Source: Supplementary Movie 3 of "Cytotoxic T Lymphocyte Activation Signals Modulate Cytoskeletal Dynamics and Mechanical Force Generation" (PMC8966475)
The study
The authors activate naive CD8+ T cells from OT-I mice in culture for three days, either with peptide-MHC plus the co-stimulatory protein B7-1 (two signals, 2SI) or with the same plus the cytokine interleukin-12 (three signals, 3SI). They then compare the cytoskeleton and mechanical forces of the resulting cytotoxic T cells where they contact a stimulating surface.

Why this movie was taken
It is part of the comparison of myosin II between the two conditions. Live cells express EGFP-tagged myosin light chain (MLC-EGFP, shown in grey; brighter means more labelled myosin II near the glass) and sit on a coverslip coated with anti-CD3 antibody, which triggers the T cell receptor. Left: one 2SI cell; right: one 3SI cell. TIRF microscopy shows only the layer next to the glass. One frame per second, printed clock 0 to 300 s; how long the cells had been on the glass at 0 s is not stated. Scale bar 5 µm.

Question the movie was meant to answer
How is myosin II distributed at the contact surface, how does it move over time, and does this differ between a 2SI and a 3SI cell?

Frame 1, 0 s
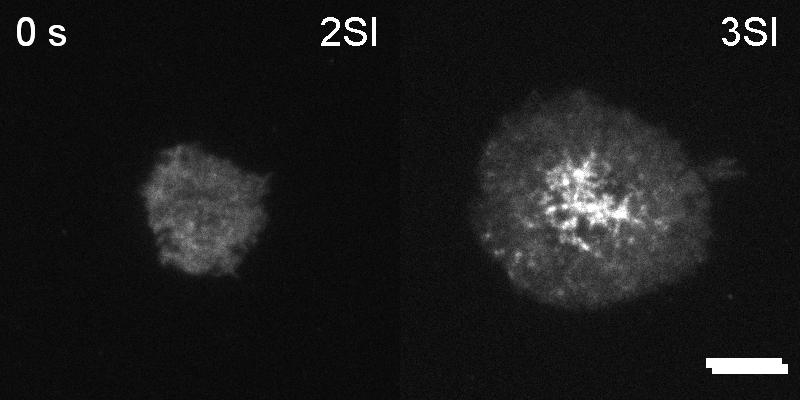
Each cytotoxic T cell here is pressing an anti-CD3 glass surface as if it were a target cell. T cell receptor signalling normally drives actin polymerisation at the rim, which spreads the cell, while myosin II assembles into bipolar filaments that pull on actin further in. In other T cells this contraction, together with inward actin flow, helps carry receptor clusters toward the centre and puts force on the contact. MLC-EGFP reports where myosin II lies near the glass, not how hard it pulls. The movie asks whether IL-12 during priming changes that organisation and its motion.

At the start of the clock the two cells already differ. The 3SI cell has spread into a broad, rounded contact about 14 µm across, and its myosin is concentrated in a central mesh of bright clumps and short strands, probably assembled filaments, with a dim surround and a few puncta toward one edge. The 2SI cell covers only about 8 µm, has a ragged, spiky margin, and holds its myosin as a faintly mottled haze without a central focus. The 2SI cell could simply be at an earlier stage of spreading, or express less MLC-EGFP, so one still frame cannot assign the difference to IL-12.

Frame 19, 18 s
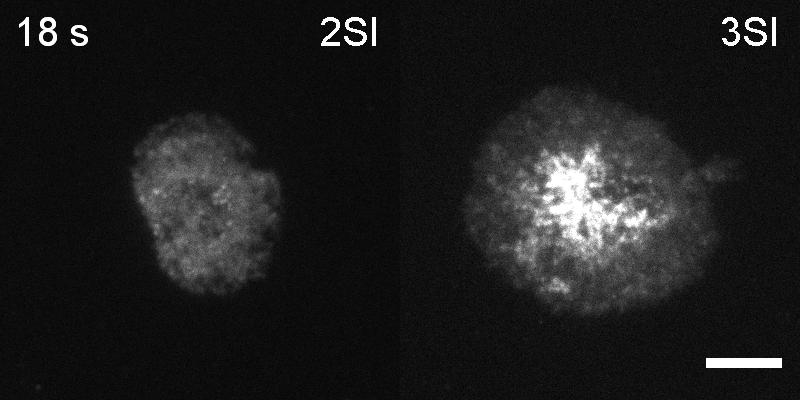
The 2SI cell is still actively spreading, which supports the earlier caution that it may be at a younger stage of contact. Its footprint grows by more than half in 18 s, lengthening from about 9 to 12 µm, as the spiky margin gives way to smoother, rounded lobes, probably pushed out by actin polymerisation at the rim. Its myosin stays diffuse, with only a small dim central patch and a few faint puncta beside it by the end, and it shows no inward drift yet.

The 3SI cell spreads far more slowly, by under a tenth in area, but keeps building its central myosin network: the mesh brightens, thickens and fills in, and a separate punctum becomes continuous with one of its arms within seconds. Its myosin already moves inward at about 20 nm/s midway between rim and core, as expected if inward actin flow carries filaments toward the centre. Puncta near one edge give way to larger clumps further in, although one clump stays almost in place from 9 s. Local assembly, or membrane settling closer to the glass, probably adds to the signal too.

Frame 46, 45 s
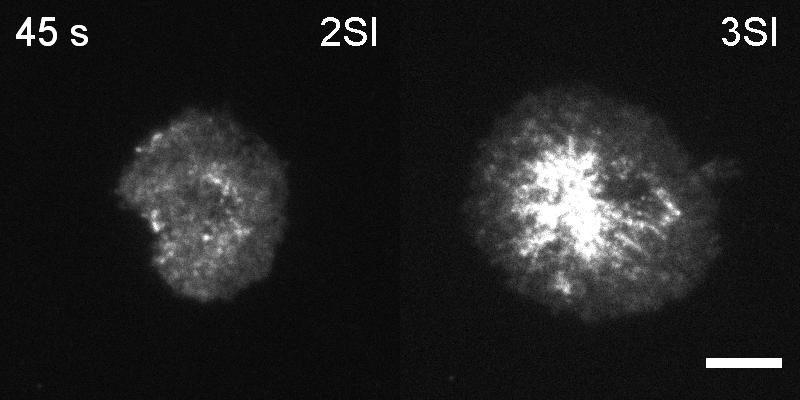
The 2SI cell begins gathering its diffuse myosin into local assemblies, first at its edge. Puncta line one flank by 27 s, and a notch forms there from about 36 s, with myosin concentrated along its concave margin by 45 s. The notch comes from uneven spreading, not retraction: the myosin-lined stretch stays within about 0.1 to 0.2 µm of where it was, while the lip above it advances by roughly 1 µm and the lip below by about 0.5 µm. Cortical myosin tension may hold that stretch back, although a failed adhesion would leave the same gap. Elsewhere the margin still advances, filling the earlier notch, and a faint broken arc of myosin appears around the dim centre. This weakens any simple reading that 2SI cells cannot assemble myosin.

The 3SI cell's outline creeps out only slightly while its central network widens and reorganises. The thick arm thins into finer radial strands by 45 s, and puncta seen at 40 s join into a bent line across a dim pocket. Such alignment suggests myosin filaments organising along actin bundles under tension, but actin and force are not imaged. The core is saturated, so further accumulation there cannot be judged.

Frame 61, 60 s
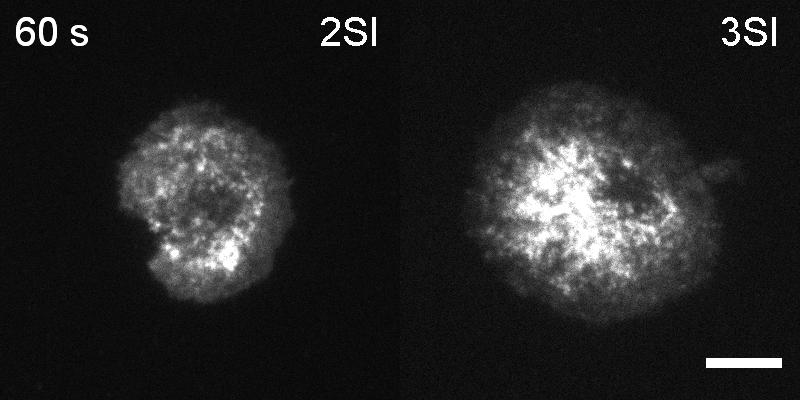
The 2SI cell is now sorting its myosin into a ring, the layout expected when an actin-polymerising rim surrounds a contractile zone. Myosin around the dim centre brightens from about 50 s, and by 60 s puncta form an incomplete ring with its heaviest cluster on the side nearest the notch's lower lobe. Outside it lies a smooth, myosin-poor band that keeps advancing slowly. Centripetal movement now begins: myosin in the outer 1.5 µm moves inward at about 25 nm/s, fastest over the top and on the flank opposite the notch, while it hardly moves near the centre. Inward actin flow probably carries it, as puncta that lined the upper flank at 48 s give way to puncta further in. New assembly on site must also contribute, because the lower cluster grows within seconds. The notch's stalled margin still does not retract, and its brightest punctum fades.

The 3SI cell keeps its spread contact while its dense core loosens into a broader, grainier mesh, with peripheral myosin drifting inward at a similar speed. The bent line straightens by 50 s, then breaks into clumps, so that alignment was short-lived; the dim pocket beside it remains. Both cells are remodelling myosin, but only the 3SI cell fills its centre.

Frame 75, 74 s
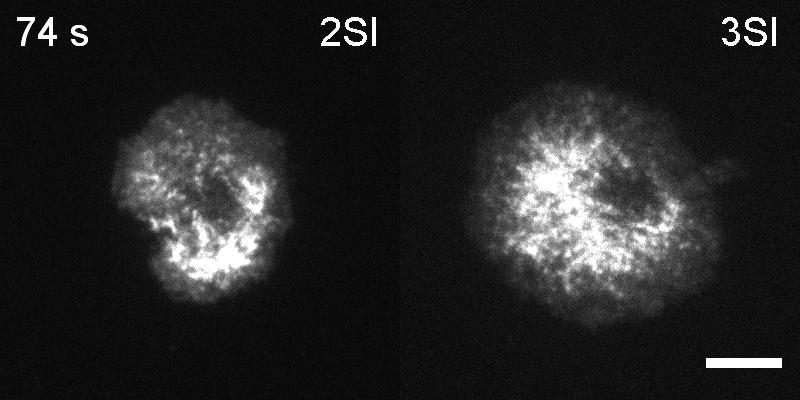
The 2SI cell's ring becomes lopsided as myosin assembly shifts toward one side. Puncta on the upper side fade by about 67 s, while the lower cluster grows and merges with the flank into a thick crescent around the dim centre by 74 s. Peripheral myosin still moves inward at close to 30 nm/s, so upper filaments are probably carried inward as they disassemble, while RhoA-driven assembly may be favoured below, perhaps drawing on a shared myosin pool; neither signalling nor exchange is imaged. Membrane lifting could also dim the upper side, yet its diffuse signal and footprint persist. The myosin-poor band outside the crescent narrows while the upper margin becomes angular, so contractile and protrusive zones are probably separating. Myosin re-accumulates along the notch from about 65 s, yet the upper part of the notch margin creeps forward by 0.2 to 0.3 µm, so this myosin does not visibly pull the edge in.

The 3SI cell nearly keeps its outline and redistributes its mesh more evenly around a clearer, off-centre pocket. Both cells now border a dim region with myosin, but the 3SI network remains broader.

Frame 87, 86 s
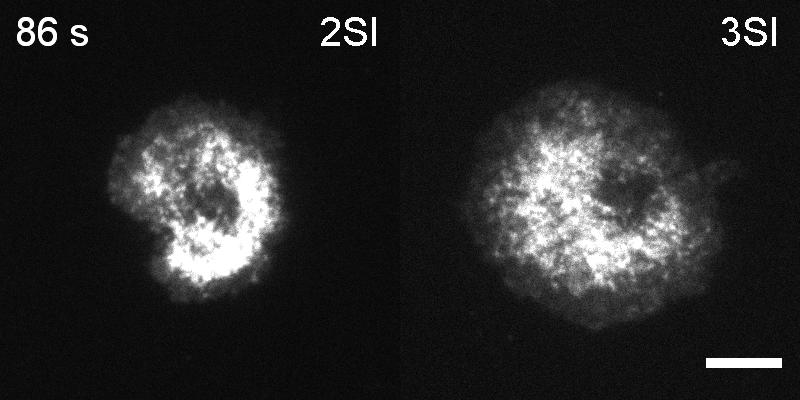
The 2SI cell now recruits myosin II strongly to the contact, turning its lopsided crescent into a nearly closed ring. The crescent thickens from about 78 s and extends up the flank opposite the notch. Puncta then fill in above the dim centre, leaving only the notch side sparse by 86 s. The upper side thus regains myosin while the lower crescent still grows, which weakens my earlier idea that the two sides compete for a fixed pool. Delivery from cytosol above the TIRF layer, with RhoA-driven filament assembly, probably supplies the gain. Closer membrane contact alone fits less well, because the upper rim dims as the ring brightens. Its angular upper corner also fades, through thinning, lifting or slight retraction. The crescent is saturated, hiding further gain there.

The 3SI cell keeps its outline, but its brightest core and short radial strands give way to a more even, granular mesh around a rounder pocket. Its network is redistributing, while the 2SI cell's is still building.

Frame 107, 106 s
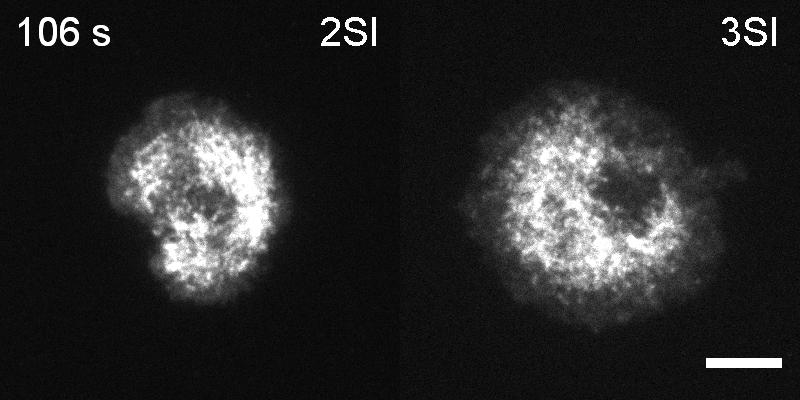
The 2SI cell shifts from building its myosin ring to redistributing it. The saturated lower crescent persists to about 90 s, then loosens into a granular mesh, while the heaviest accumulation moves to the flank opposite the notch by 93 to 96 s. That flank breaks up in turn from about 103 s as puncta fill in beside the notch, leaving a broader, more even ring by 106 s. Myosin meanwhile flows steadily inward, at about 30 nm/s in the outer 1.5 µm and slowing almost to a stop at the centre. Sideways movement around the ring is much slower, roughly 10 nm/s, so filaments could slide only about 0.2 µm in this time. The sectors therefore probably change by local assembly and disassembly, perhaps following shifting RhoA activity. Bleaching alone cannot explain it, because some sectors brighten as others dim. Myosin also intrudes on the dim centre, and the notch persists without deepening.

The 3SI cell's footprint creeps out slightly as its pocket widens and its mesh gathers into a brighter arc along the pocket's lower flank, with a wider myosin-poor band outside. Its outer myosin also flows inward, at about 20 nm/s, so flow and local turnover may shape this arc together. The cells now look more alike, both ring-like, which favours contact age as part of their initial difference.

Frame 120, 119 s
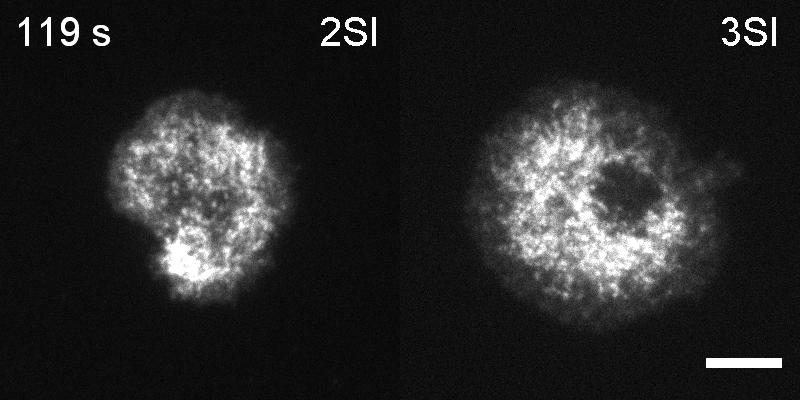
The 2SI cell takes its ring apart along one flank while myosin II concentrates at one spot. The flank opposite the notch fades from saturated to a moderate granular mesh, mostly after 112 s. A cluster on the notch's lower lobe brightens by 108 s and remains the heaviest site. It starts growing before most of the flank fades and sits across the cell from it, and myosin moves around the ring at no more than about 15 nm/s, so filaments sliding along the ring are unlikely to be its main source. Local assembly, probably RhoA-driven, fits better. Puncta also blur the dim centre, while the notch barely changes, so whatever pull the cluster exerts is balanced so far, perhaps by adhesion.

The 3SI cell instead sharpens its pocket: the interior darkens, a thin myosin strand borders its upper side, and the lower arc spreads into an even mesh. Its contact has crept out by about a fifth in area since the clock began, so its early outline was not fixed. Myosin may be cleared along with central actin, as at other cytotoxic synapses, or the membrane may lift there.

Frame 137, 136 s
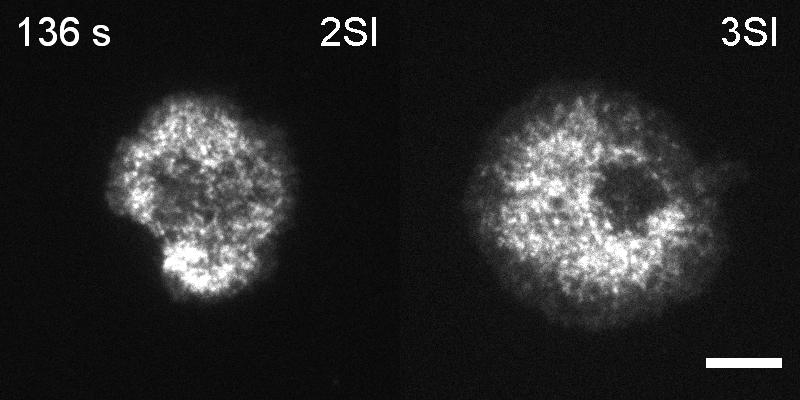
The 2SI cell rebuilds a ring, so its loss of myosin along one flank at 119 s was one phase of continuing turnover. The lower-lobe cluster loosens by about 125 to 128 s, then regains strength by 136 s, while a second accumulation grows on the notch's upper lip from about 122 s. As the lower cluster recovers, that lobe's outer face draws in by about 0.3 to 0.4 µm, the first clear retraction of this cell's edge beside a myosin cluster. Contraction probably contributes, though a weakened adhesion could release the edge too. The myosin-loaded upper lip does not retract and creeps slightly forward, so loading alone does not set the edge's direction. The dim centre reopens, and puncta extend into the formerly myosin-poor upper rim as the flank opposite the notch thins. Myosin returning to the same lobe suggests repeated local assembly, perhaps through pulses of RhoA activity, though changing membrane contact could contribute.

The 3SI cell keeps its footprint and off-centre pocket while its surrounding mesh shifts only subtly. The pocket therefore persists as the filaments around it remodel, whereas the 2SI cell moves its main accumulations between sectors.

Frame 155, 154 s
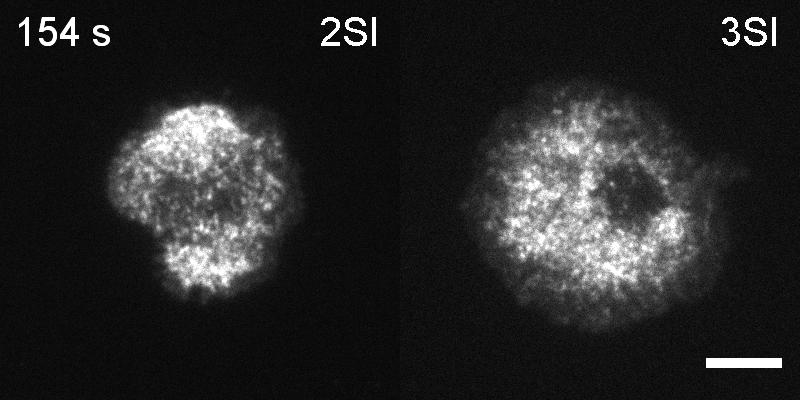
The 2SI cell polarises its myosin II into two opposing caps, with the dim centre between them. The lower-lobe cluster spreads across the lobe and saturates by about 142 to 148 s, while a second cap builds above the centre and extends to the upper margin. As that cap fills, the margin pulls in by about 0.4 µm, mostly from 144 to 154 s, and becomes a sharp, myosin-rich edge. The lower lobe draws in by a further 0.2 µm and its edge turns ragged with short spikes, possibly retraction fibres. Both fit local actomyosin contraction overtaking protrusion, probably by RhoA-driven assembly at each site, though weakened adhesion could contribute. By 154 s the lower cap is loosening and puncta return to the flank opposite the notch, so this polarity too is transient. The notch's upper lip has lost its accumulation yet the notch remains, so it does not need myosin on both lips to persist.

The 3SI cell keeps its footprint and pocket, with only a few puncta appearing inside, so its layout stays stable while its mesh is remodelled locally.

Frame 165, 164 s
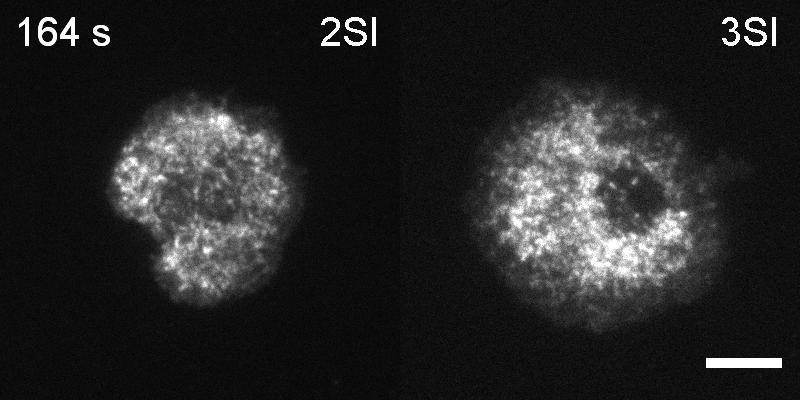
The 2SI cell dissolves both myosin caps and begins to protrude again where they were. The lower cap loosens first, by about 157 s, leaving a short-lived bright cluster on the notch's lower lip; that lobe regains about 0.2 µm and its ragged edge becomes smoother. The upper cap then shrinks to one small focus by 164 s. As its myosin withdraws from the edge, a dim, myosin-poor rim opens beyond it, but the margin itself has advanced by only 0.1 to 0.2 µm on average, less than half of what it lost. Retraction and re-advance that track myosin strengthen the idea that local contraction briefly outpaced actin-driven protrusion, although membrane re-contacting the glass could look similar. Myosin meanwhile builds on the upper lip and flank beside the notch from about 159 s, so bleaching alone cannot explain the caps' loss; local filament turnover fits better.

The 3SI cell keeps its footprint and pocket. A few distinct puncta persist inside the pocket, so this zone is not wholly cleared of myosin, and the surrounding mesh shows only modest local remodelling.

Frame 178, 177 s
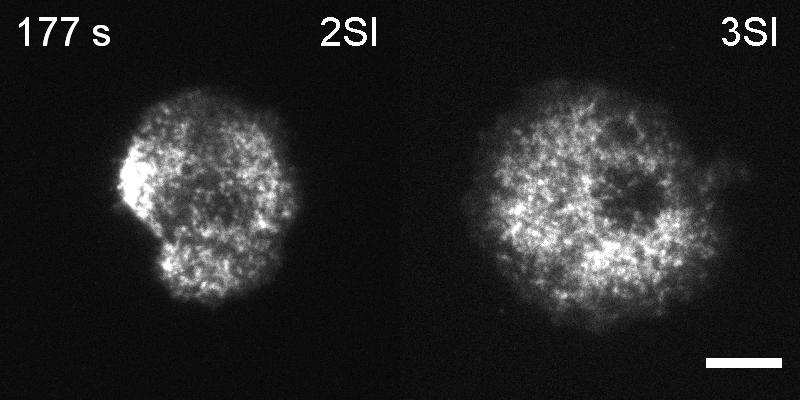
The 2SI cell concentrates myosin II into one dense cap on the notch's upper lip, and that lip now pulls in. Puncta first encircle a small dim spot there. The spot fills between about 168 and 173 s and the cap saturates, while the lip retracts by roughly 0.6 µm and its rounded edge straightens into a taut, myosin-lined margin running into the notch. Rapid local filament assembly, probably RhoA-driven, followed by cortical contraction fits best, although weakened adhesion could help release the edge. The notch gets shallower because its lip withdraws, not because the gap refills. Opposite behaviour occurs at the upper margin: its last myosin focus is gone by 166 s and a myosin-poor rim advances slightly, with puncta entering one side of it from 175 s.

The 3SI cell keeps its footprint while its bright arc spreads into a more even mesh. Its pocket persists as the puncta inside weaken, and a smaller dim patch becomes enclosed above it, so gaps in the network can form locally without retraction.

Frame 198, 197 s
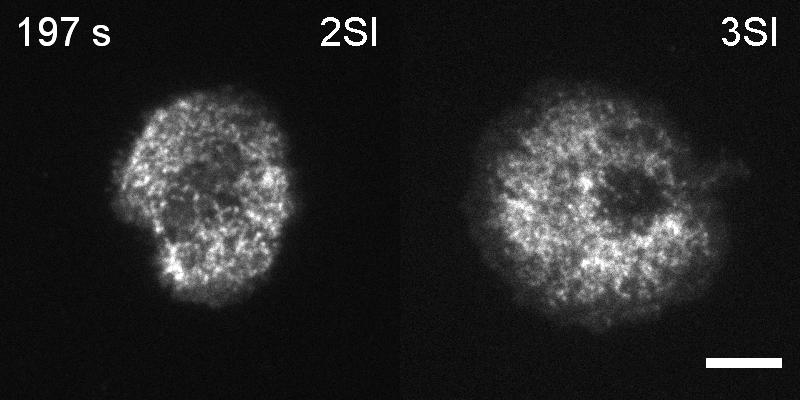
The 2SI cell dissolves its cap on the notch's upper lip and protrudes there again, the second site where loss of myosin precedes edge advance. The cap loosens from about 180 s and is a moderate mesh by 190 s. From about 187 s a dim, myosin-poor lobe spreads beyond it, by up to about 0.7 µm on the notch side but only about 0.2 µm on the lip's outer face, restoring the notch's overhang. This fits actin-driven protrusion resuming as contraction relaxes, although membrane re-contact could look similar. The lower lip keeps its cluster, and a dim rim also emerges below that lobe by 194 s. Meanwhile myosin strands divide the lower centre into small dim pockets, clearest at 190 to 194 s, suggesting filaments organising along actin around cleared patches. The flank opposite brightens, so myosin is again spread as a broad ring.

The 3SI cell keeps its footprint and pocket, whose interior darkens by about 187 s. Its mesh evens out and dims slightly, possibly from bleaching, and the small dim patch above the pocket becomes less distinctly enclosed. Peripheral myosin in both cells still drifts inward, at about 15 nm/s, slower than around 100 s. The 3SI margin shows no comparable retraction and re-advance.

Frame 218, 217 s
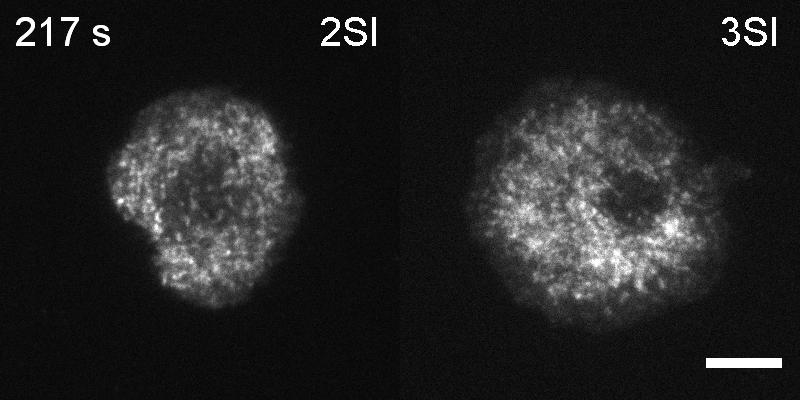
The 2SI cell keeps cycling each part of its edge between myosin-poor protrusion and myosin loading, now with neighbouring sectors in opposite phases. The lobe that had just re-extended over the notch fills with puncta by about 207 s, and by 217 s myosin lines its edge into the notch, without clear retraction yet. Along the flank above it, myosin withdraws and a rounded, myosin-poor rim emerges from about 207 s; a narrower rim appears opposite the notch as that flank fades. Actin-driven protrusion into relaxed sectors probably explains both, though new membrane contact could contribute. The lower-lip cluster disperses by 204 s. The strands dividing the lower centre break up as their pockets join the main dim zone, so that subdivision was short-lived.

The 3SI cell keeps its footprint and pocket. The small dim patch above the pocket becomes distinct again, so its loss at 197 s was temporary, and myosin stays heaviest below the pocket.

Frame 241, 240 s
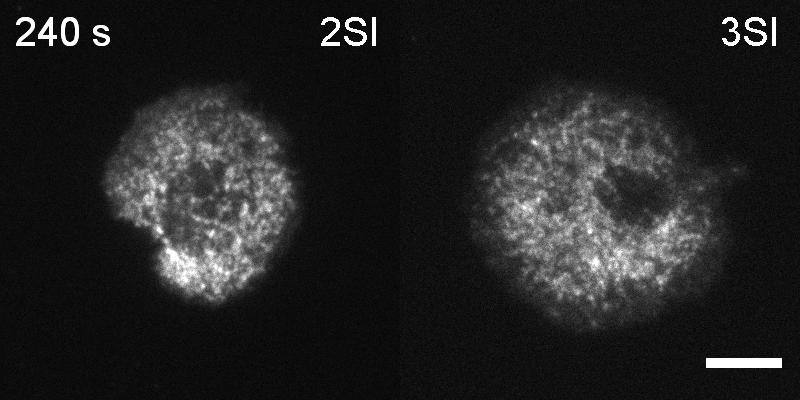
The 2SI cell draws myosin II into a thin cable along the notch while rebuilding the cluster on its lower lip. Puncta align along the concave margin between about 225 and 232 s, suggesting filaments organising on a cortical actin bundle, perhaps under tension. The cable becomes more broken by 240 s as the lower lip saturates, and the notch does not clearly deepen.

The myosin-lined upper lip does not retract. Myosin shifts inward from its edge and a dim rim advances by about 228 to 236 s, before puncta start re-entering it. Edge loading therefore does not always produce retraction, so the link I drew is only partial. A short bright line on the upper flank vanishes by 236 s, while the flank opposite the notch refills almost to its edge. Strands again divide the centre into dim pockets, making that subdivision recurrent.

The 3SI cell keeps its footprint as its pocket stays dark and the myosin wall on its outer side, toward the thin extension, thins by about 230 to 240 s until it barely separates the pocket from the dim margin. The patch above is less distinct. Local filament loss or membrane lifting could explain the thinning.

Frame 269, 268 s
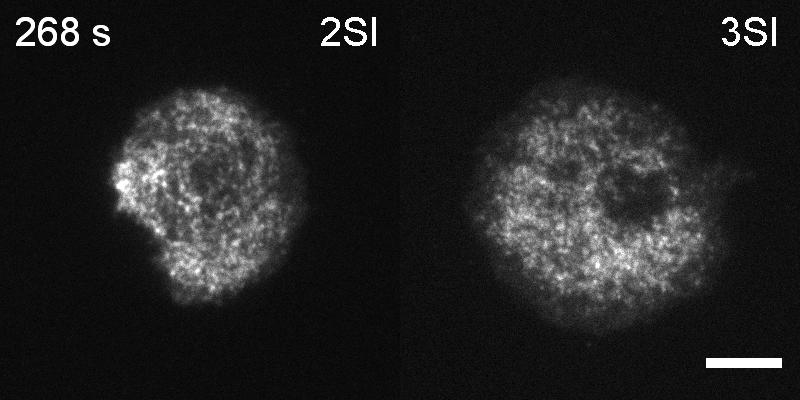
The 2SI cell moves its main myosin II accumulation from the notch's lower lip to its upper lip, where the edge pulls in again. The lower cluster peaks at about 249 to 254 s, then loosens from 259 s, and a dim, myosin-poor rim appears below it by 268 s. The upper-lip cap builds from about 249 s, before the lower one fades, so local assembly fits better than transfer of the same filaments. As it condenses at the edge, that lip becomes ragged and retracts by roughly 0.5 µm, leaving a straighter, shallower notch. This repeats the behaviour at 177 s and strengthens the contraction link, although edge loading still does not always cause retraction. Opposite the notch, a dim rim widens, consistent with protrusion. Short strands in the lower centre give way to faint concentric arcs around it by 268 s, perhaps myosin following circumferential actin bundles.

The 3SI cell keeps its footprint and pocket, which puncta now border more closely; the patch above it is distinct again.

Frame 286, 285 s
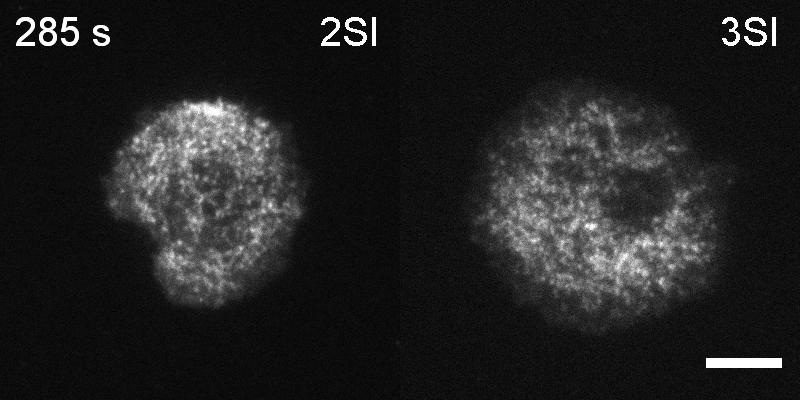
The 2SI cell moves its contraction-like behaviour from the notch's upper lip to the upper margin, again in opposite phases. The lip's cap loosens from about 271 s, and between about 273 and 279 s that lip re-advances by roughly 0.3 µm, becoming a dim, myosin-poor lobe that restores the notch's overhang. The upper margin meanwhile withdraws steadily throughout, by about 0.5 µm, as myosin gathers along it and forms a dense edge cap with tiny spikes by 282 to 285 s. Retraction runs alongside the build-up rather than waiting for the cap's peak, so contraction probably acts while filaments assemble; weakened adhesion could also contribute, and a withdrawing edge would itself crowd myosin. The faint concentric arcs prove short-lived, replaced from about 279 s by strands around small central pockets, a pattern seen twice before.

The 3SI cell keeps its footprint. A short strand appears above the pocket by 282 s, probably filaments aligning along an actin bundle, while the brighter arc below it evens out. The myosin wall on the pocket's outer side thins again from about 280 s, so its remodelling stays internal.

